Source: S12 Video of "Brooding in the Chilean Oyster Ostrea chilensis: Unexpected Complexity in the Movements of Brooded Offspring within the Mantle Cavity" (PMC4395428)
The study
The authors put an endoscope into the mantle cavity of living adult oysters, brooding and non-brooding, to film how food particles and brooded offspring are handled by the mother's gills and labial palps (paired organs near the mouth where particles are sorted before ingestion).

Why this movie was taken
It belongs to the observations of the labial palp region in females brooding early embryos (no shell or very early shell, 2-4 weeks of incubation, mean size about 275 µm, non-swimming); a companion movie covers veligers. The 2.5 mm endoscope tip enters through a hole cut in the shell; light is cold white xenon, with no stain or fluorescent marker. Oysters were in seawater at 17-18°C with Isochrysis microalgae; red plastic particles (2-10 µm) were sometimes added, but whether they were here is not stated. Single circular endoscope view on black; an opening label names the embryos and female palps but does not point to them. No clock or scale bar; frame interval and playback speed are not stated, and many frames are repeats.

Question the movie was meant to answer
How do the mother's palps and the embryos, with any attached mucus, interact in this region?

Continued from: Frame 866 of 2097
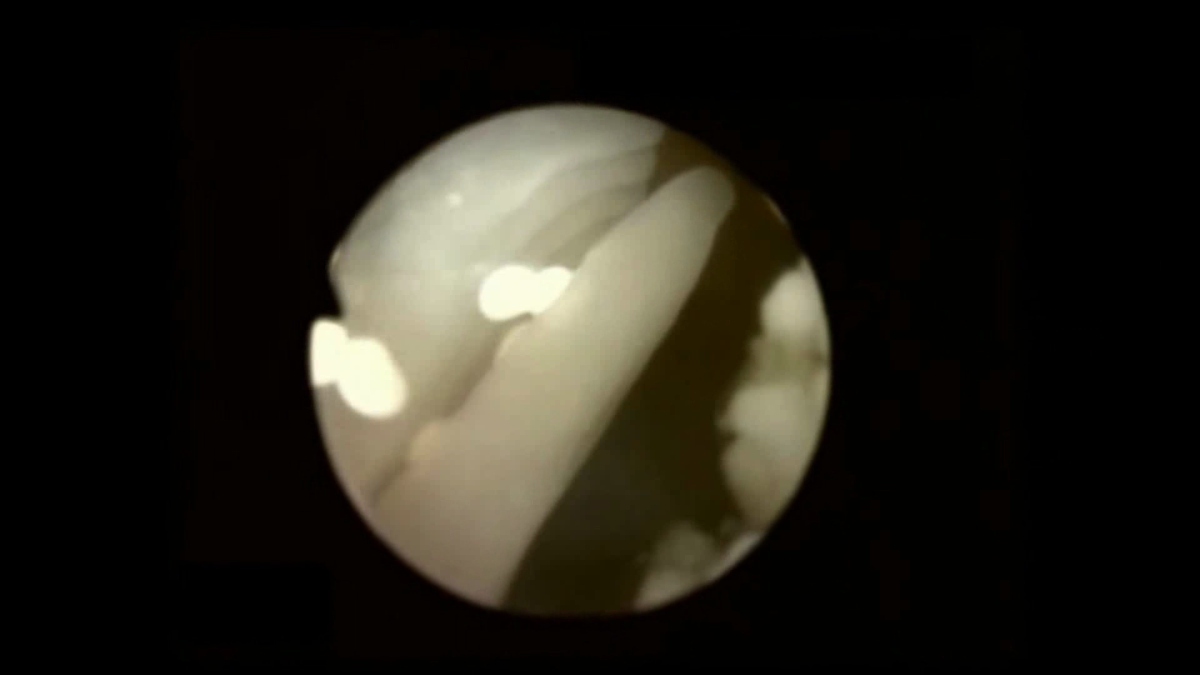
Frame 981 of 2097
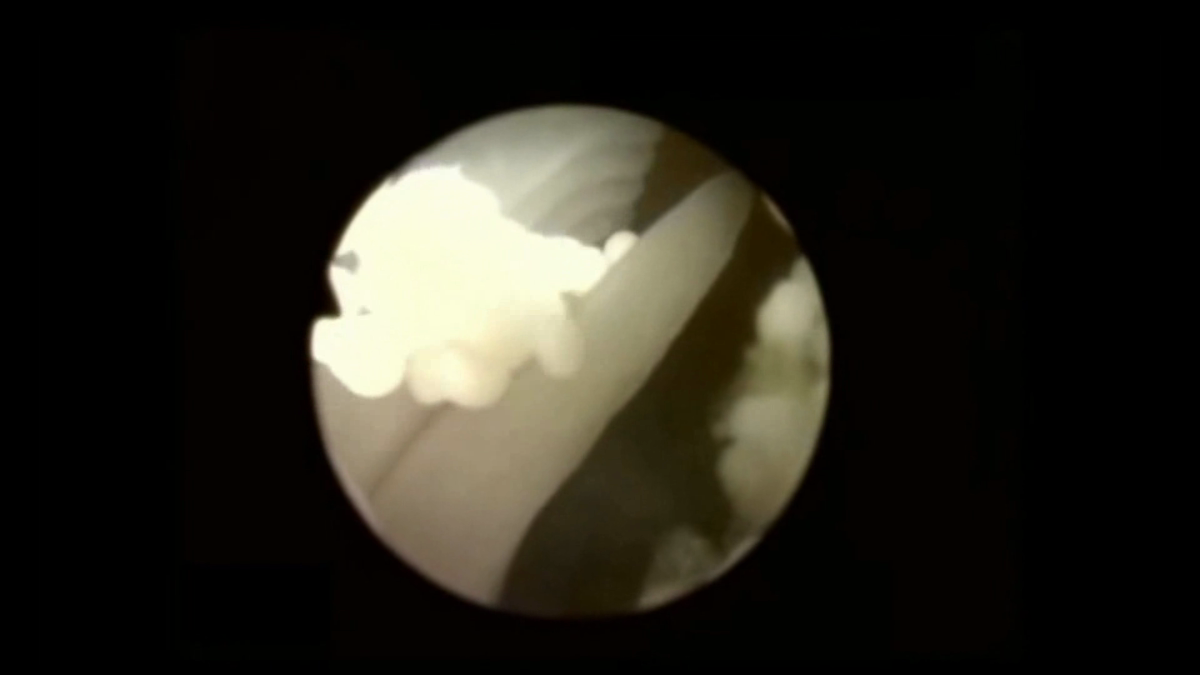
The mother's palps now face a large clump of embryos, far too bulky for the cleft's single file. The two bodies at the farther palp's base were probably its front: more follow until a mass spreads across that palp's inner face and over the nearer palp's margin. Its members stay packed as they advance, which suggests something binds them.

Mucus is the likely binder, and a probable strand now shows. A thin, pale thread runs from the rear embryo of the earlier pair across the farther palp's ridges, shifts with that embryo and carries a tiny speck at its far end. A lit fold is less likely because it crosses the ridges and moves, but it is not excluded. The clump then covers the thread, so whether it is removed is unseen.

The pair itself was only briefly held crosswise: it turns in line with the cleft, moves toward the tips and slips largely beneath the nearer palp's edge. Later an embryo hidden there rises until it is fully exposed, then settles again as the clump's front closes in, so sinking is reversible. That front forms a narrow extension toward the tips, so the palps may draw a clump out into a file. Two small bodies meanwhile emerge low on the nearer palp's outer side and drift baseward.

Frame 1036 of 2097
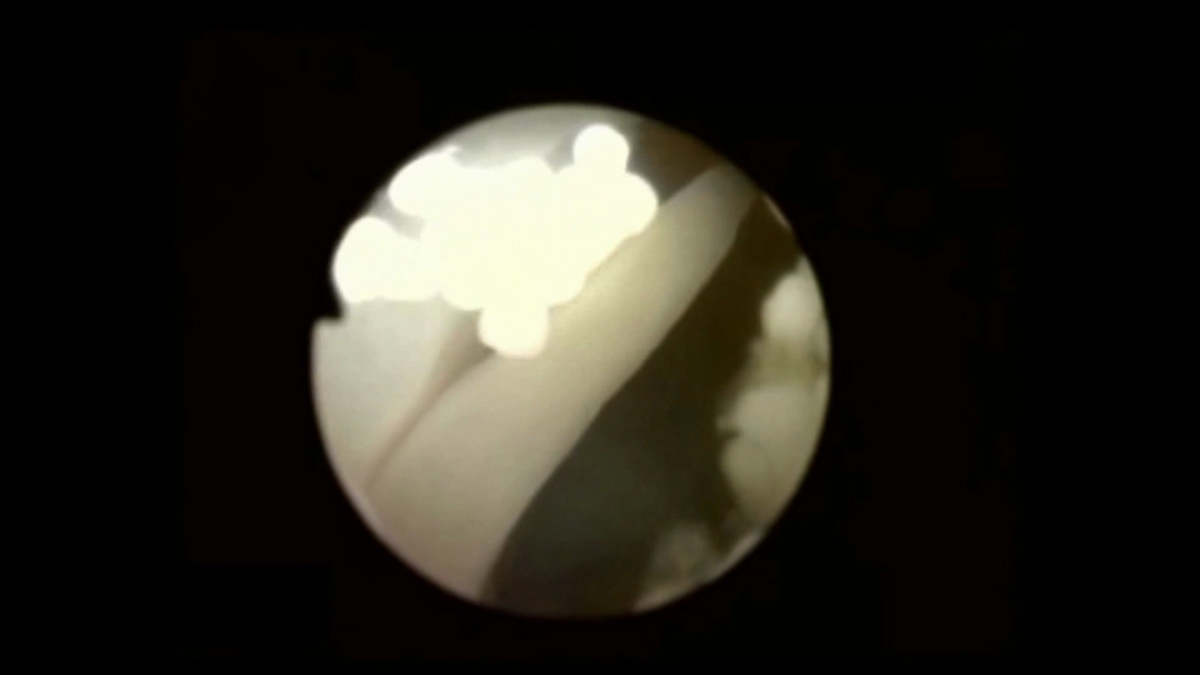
The mother's palps are carrying the embryo clump toward their tips as one unit, but it has not thinned into a file. A small gap inside the clump at first travels with its neighbours, which strengthens the case for binding, probably by mucus, though tight packing could also preserve it. The advance then slows, and the bulk catches up with the narrow leading extension, which barely moves. This weakens my earlier suggestion that the clump was being drawn out there.

One embryo over the nearer palp briefly separates, then meets the clump again, so this is not a lasting detachment. Its neighbours also shift off that palp's face, leaving its margin clear. Behind them the cleft opens into a wedge with an embryo at its apex, either because muscle parts the palps or because the clump pries them open.

By the end more embryos project individually and the rear group spreads, suggesting loosening or rearrangement. Overexposure hides the contacts, and neither mucus removal nor release is visible.

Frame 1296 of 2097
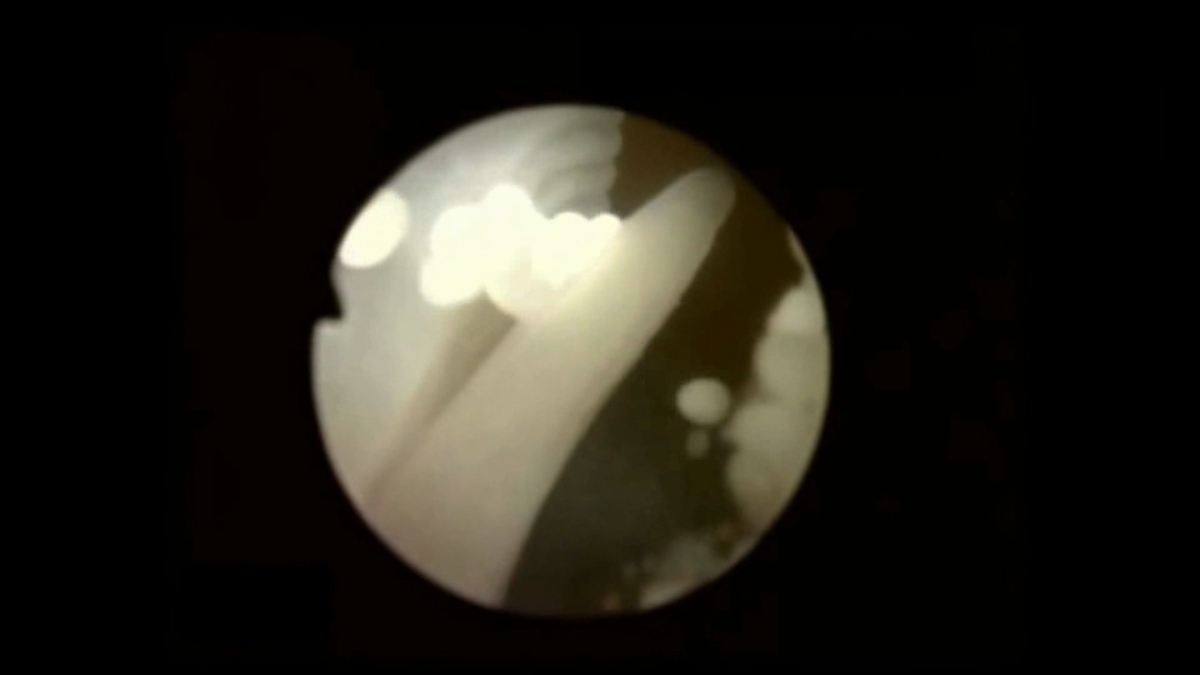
The mother's palps are taking the embryo clump in piecemeal. It first travels tipward and packs against the nearer palp's margin, where its front breaks into a row of individual embryos. These sink under that margin until only their tops show. A second group then drifts in over the farther palp and merges with the first, yet the area of visible embryos ends at about half its starting value. Since I see no stream leaving the tips, many embryos have probably passed between the palps, carried by cilia and perhaps gripped by muscle, though some may have drifted out of view.

The rear members had already come away early on, so the clump is less firmly bound than my "one unit" implied. Any mucus must be patchy or weak.

On the nearer palp's outer side the release stream resumes: more than a dozen small bodies emerge from behind its edge, singly or up to three together, and move outward and baseward. A clump enters on one side while separate embryos appear on the other, which fits separation between the palps, though none is traced through. A much smaller speck with a faint tint, possibly one of the red particles, follows a similar path. Two larger, brighter embryos instead drift in front of the nearer palp, so that water also receives embryos that bypass the cleft. No mucus removal is visible.

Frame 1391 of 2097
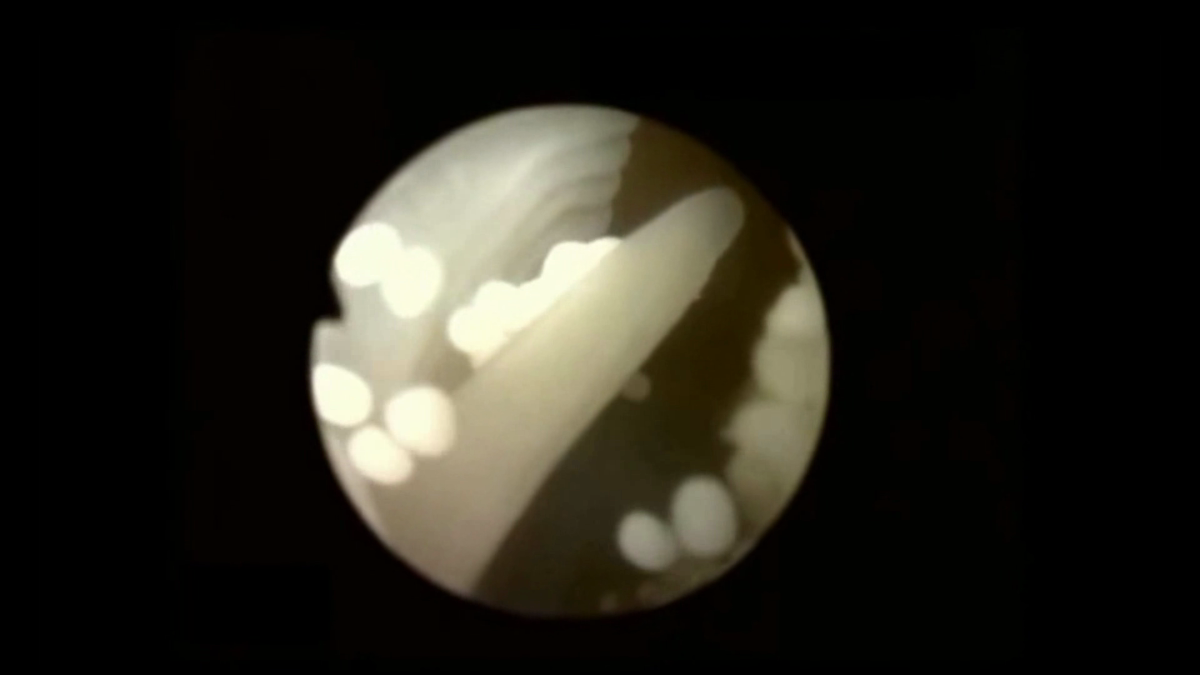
The mother's palps have reduced the clump to a narrow file along the nearer palp's margin, where embryos sink until only their upper parts show. This revives the earlier idea that a clump is drawn out into a row. The file's front stays near the same place below the ridges even as another group merges in from behind, so embryos probably leave it by passing deeper between the palps, driven by cilia, though packing could also shorten it. More arrive at the base in twos and threes, not one bound mass, so any mucus links are probably weak.

At least four small bodies emerge in turn from behind the nearer palp's outer edge and can be followed outward, most of them to the lobed mass; two leave side by side and a third follows. Another is emerging at the end. This strengthens the case for an exit behind that palp, but none is traced through the cleft, and water could still carry embryos around it. One embryo, then a blurred pair, probably nearer the lens, cross in front of the palp and move off without entering the cleft, so some embryos bypass handling. Mucus removal remains unseen.

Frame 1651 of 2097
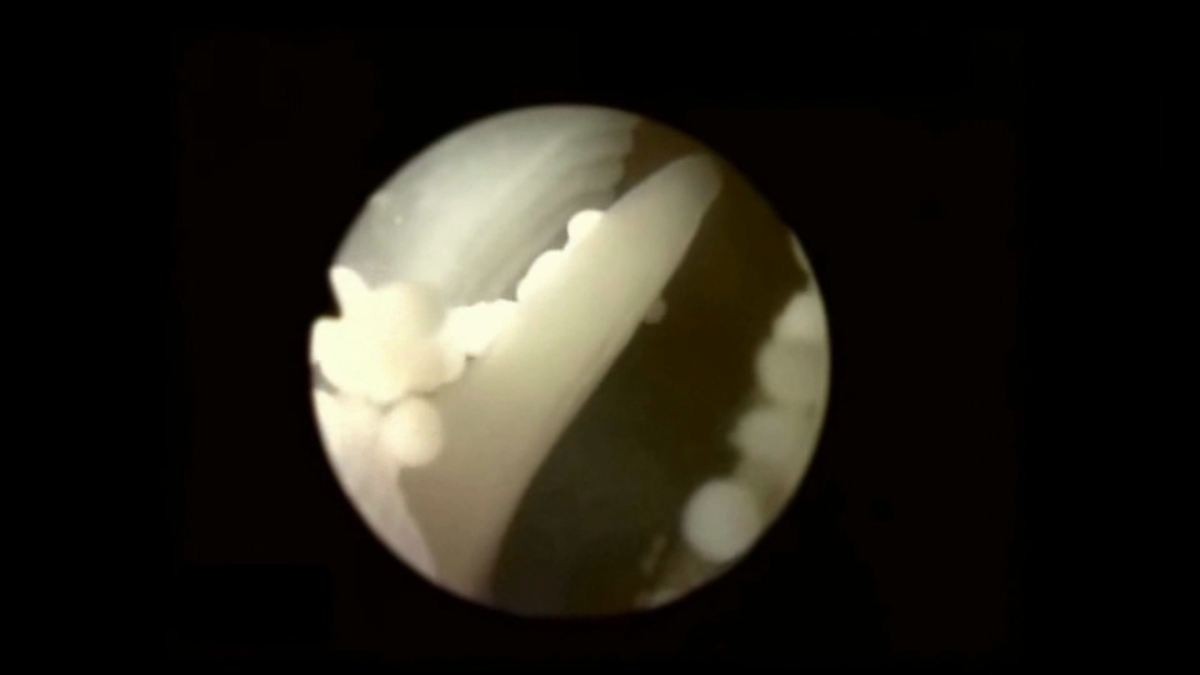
The mother's palps repeat the whole handling cycle, clearing one file of embryos and building another from a new clump. The first row sinks almost completely under the nearer palp's margin. A bulky mass then arrives on the farther palp's inner face, packs against that margin and spreads into a row that again partly sinks. Allowing for palp shift, its front stops about the same distance below the tips. This strengthens the view that embryos leave the row by passing deeper between the palps, probably on cilia with muscle setting the grip. By the end another clump feeds the row from behind, so arrivals at least match clearance.

Release keeps pace. More than a dozen small bodies emerge from behind the nearer palp's outer edge, at several points from near the tip downward, and every one that can be followed moves away. The one-way traffic fits steady discharge, though its passage from the cleft stays hidden. A cluster crosses in front of that palp still grouped, so some embryos bypass sorting. One tiny speck drifts to the row and stays on an embryo's surface. It could be a mucus fragment or particle, and it shows material being added to an embryo, not stripped from one.

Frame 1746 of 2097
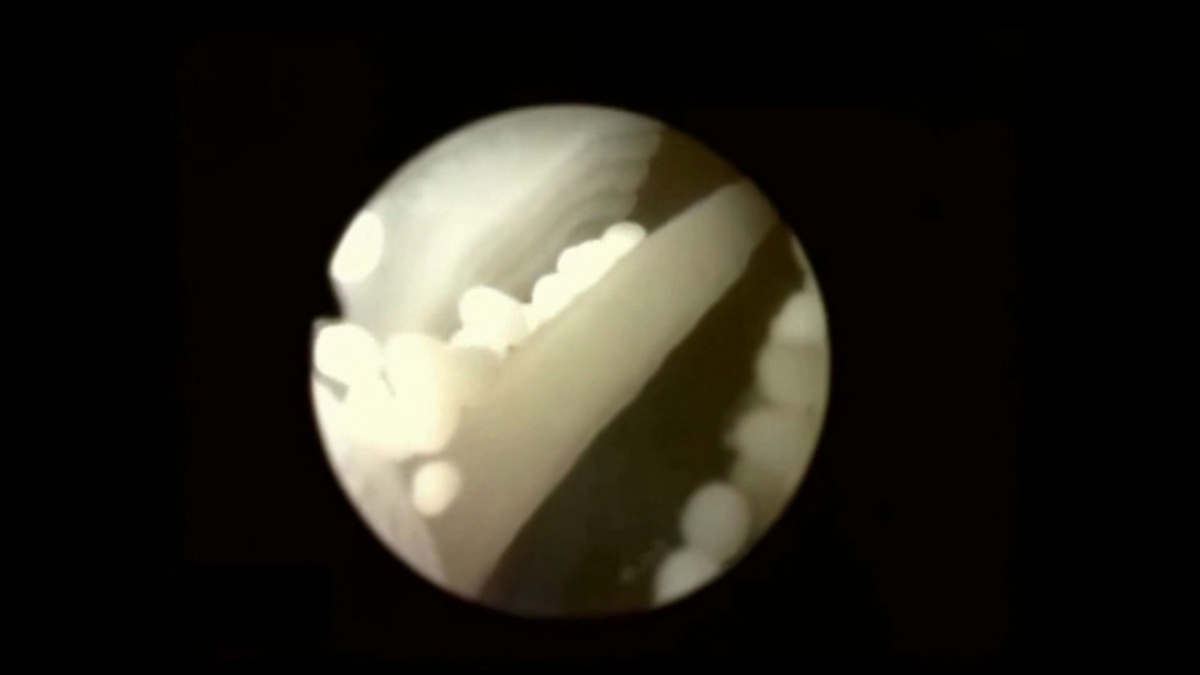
The mother's palps hold embryos at the same station below their tips and again let some rise, so sinking is not one-way. The leading embryo of the row slips under the nearer palp's margin. Later a body at the front shows as a sliver, stands almost fully exposed, then settles again. This weakens my earlier inference that sinking always means passage through: cilia or shifting muscular grip may roll embryos in place. A gap in the row opens and closes as embryos from behind catch up, while the clump at the base keeps its bulk, so arrivals still match or exceed clearance.

The nearer palp swings away from the farther one while the lobed mass barely moves, favouring palp muscle over endoscope drift.

The small body at that palp's outer edge crosses open water to the lobed mass along an unbroken path, and a fainter one later leaves the same edge nearer the base and drifts baseward. Departures are sparser here than before, although the row is full, which would fit embryos being held longer. Their origin behind the palp stays hidden, and no mucus removal is visible.

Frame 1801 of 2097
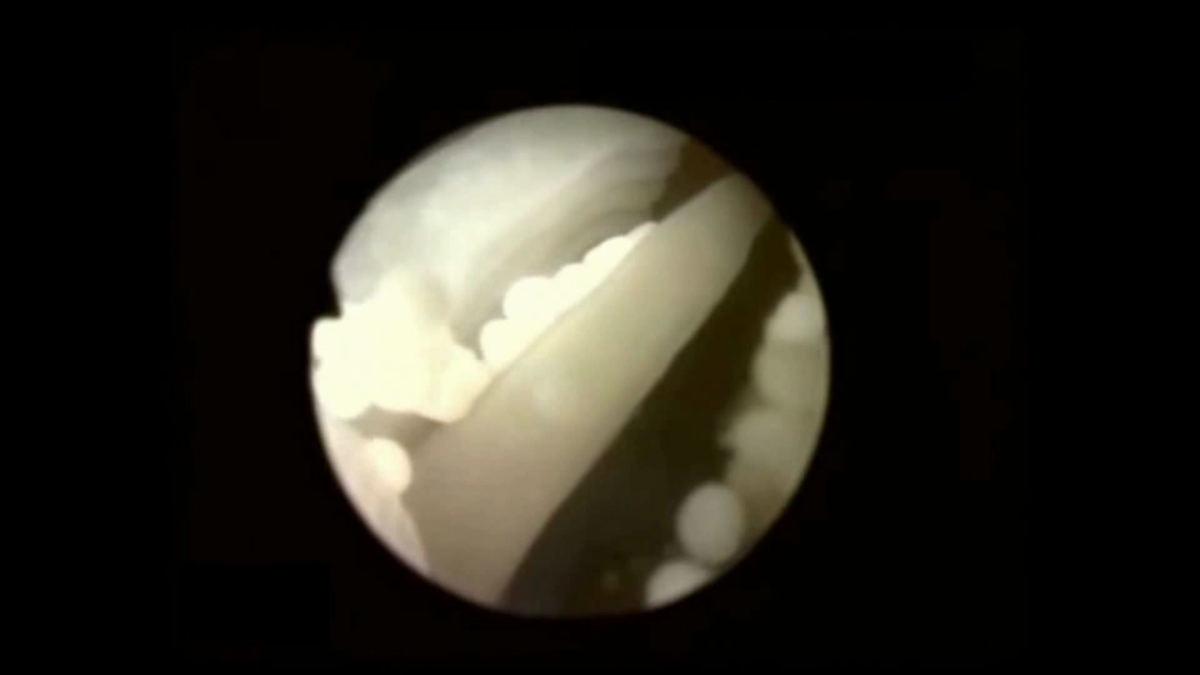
The mother's palps draw part of the embryo clump into the row while the rest loosens. An arm of packed embryos first bridges the base to the cleft and joins the row's rear; the others then stand apart as individuals with visible gaps. A dense mass soon re-forms at the base, probably from regrouping and new arrivals. Packing alone is therefore poor evidence for mucus binding, and any links seem weak or easily broken.

One embryo over the nearer palp moves back toward the base, so not every embryo is taken up on first contact. Another fades in place together with a body near the farther palp, perhaps drifting toward the lens and out of focus, or through image blending, rather than sinking.

The row's front settles low under the margin at its usual station. Three small bodies emerge in turn from behind the nearer palp's outer edge and travel outward to the lobed mass, while a fourth, already clear of the palp, drifts baseward. Release therefore continues beside a full row. Their passage through the palps and mucus removal remain unseen.

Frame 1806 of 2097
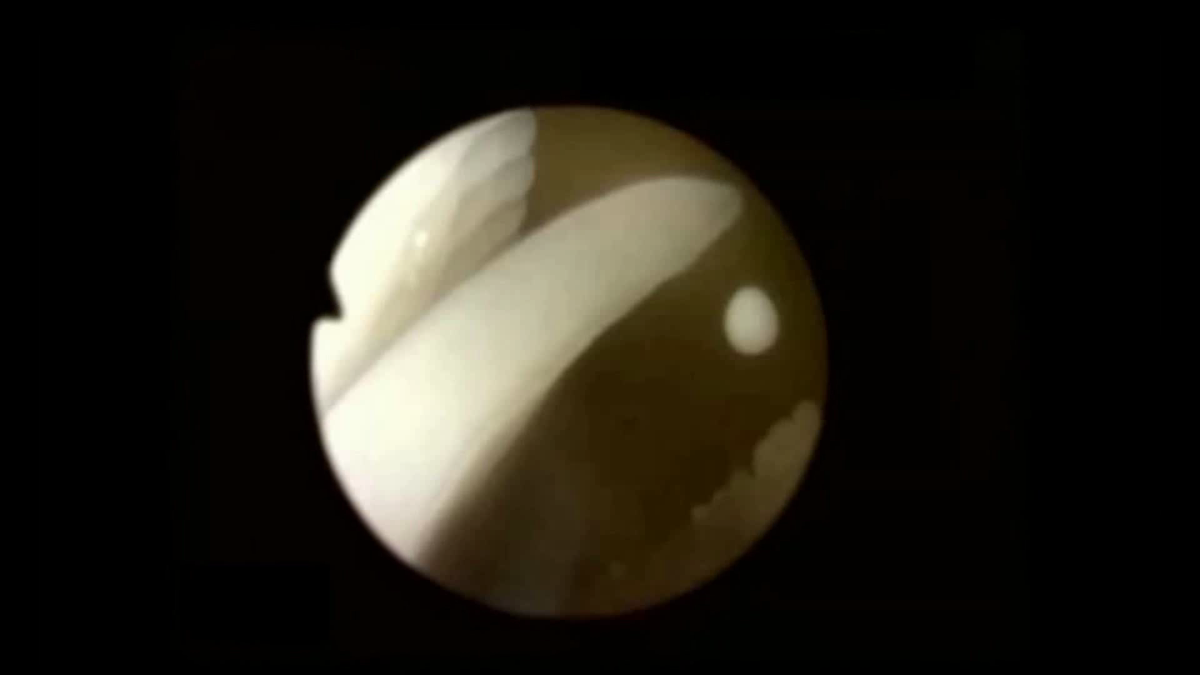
The palps now appear without any visible embryos between them, but this is probably a new shot: the row, the basal clump and the palps' positions all change in one step, and the view then stays still. The empty cleft therefore cannot be read as the mother having cleared that clump. Any embryos deeper between the palps would be hidden.

Free of embryos, the farther palp shows its sorting surface more plainly. Its folds end as overlapping scallops at the margin, supporting the earlier identification of ridges.

A single, slightly egg-shaped body, almost certainly an embryo, lies in open water on the nearer palp's outer side, touching neither that palp nor the lobed mass. Its outline is smooth, with no trailing strand, which fits the authors' idea of a released, clean embryo. Transparent mucus could be invisible, however, and its route here was not filmed, so a passing embryo is equally possible.

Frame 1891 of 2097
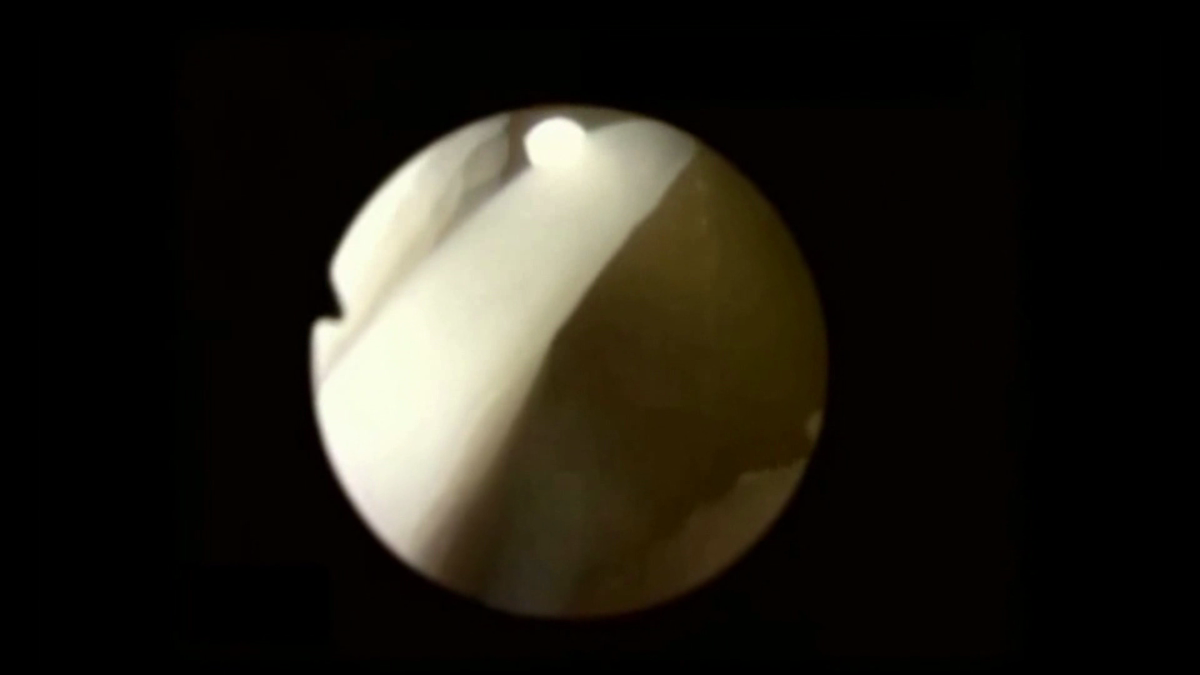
The solitary embryo is travelling back toward the cleft, not away from the palps. It rises along the nearer palp's outer side, rounds the free tip, where it is briefly cut off by the edge of the view, and returns over that palp's cleft-side margin, heading baseward. Its smooth curved path fits carriage by a local current, perhaps driven by cilia. It slows slightly at the margin, but overexposure hides whether it touches.

Behind it, tiny faint specks climb tipward nearly in line through the same open water. They could be particles caught in a fine mucus string, possibly trailing from the embryo, or simply particles in the same current; no continuous strand is certain.

The embryo's outward position therefore did not mark a final release, and one outside the nearer palp can re-enter the handling area around the tips. In another bivalve, cilia on the palps' smooth outer surface return material to the folded face to be sorted again (PMC9745791), so recirculation is plausible here.

A brighter speck slides steadily down the farther palp toward the base and into the cleft, opposite to the usual embryo traffic, while the surface around it hardly shifts. It is more likely a particle carried on a ciliary tract than a glint. The nearer palp shifts gently, probably partly with the view, since the lobed mass moves too.

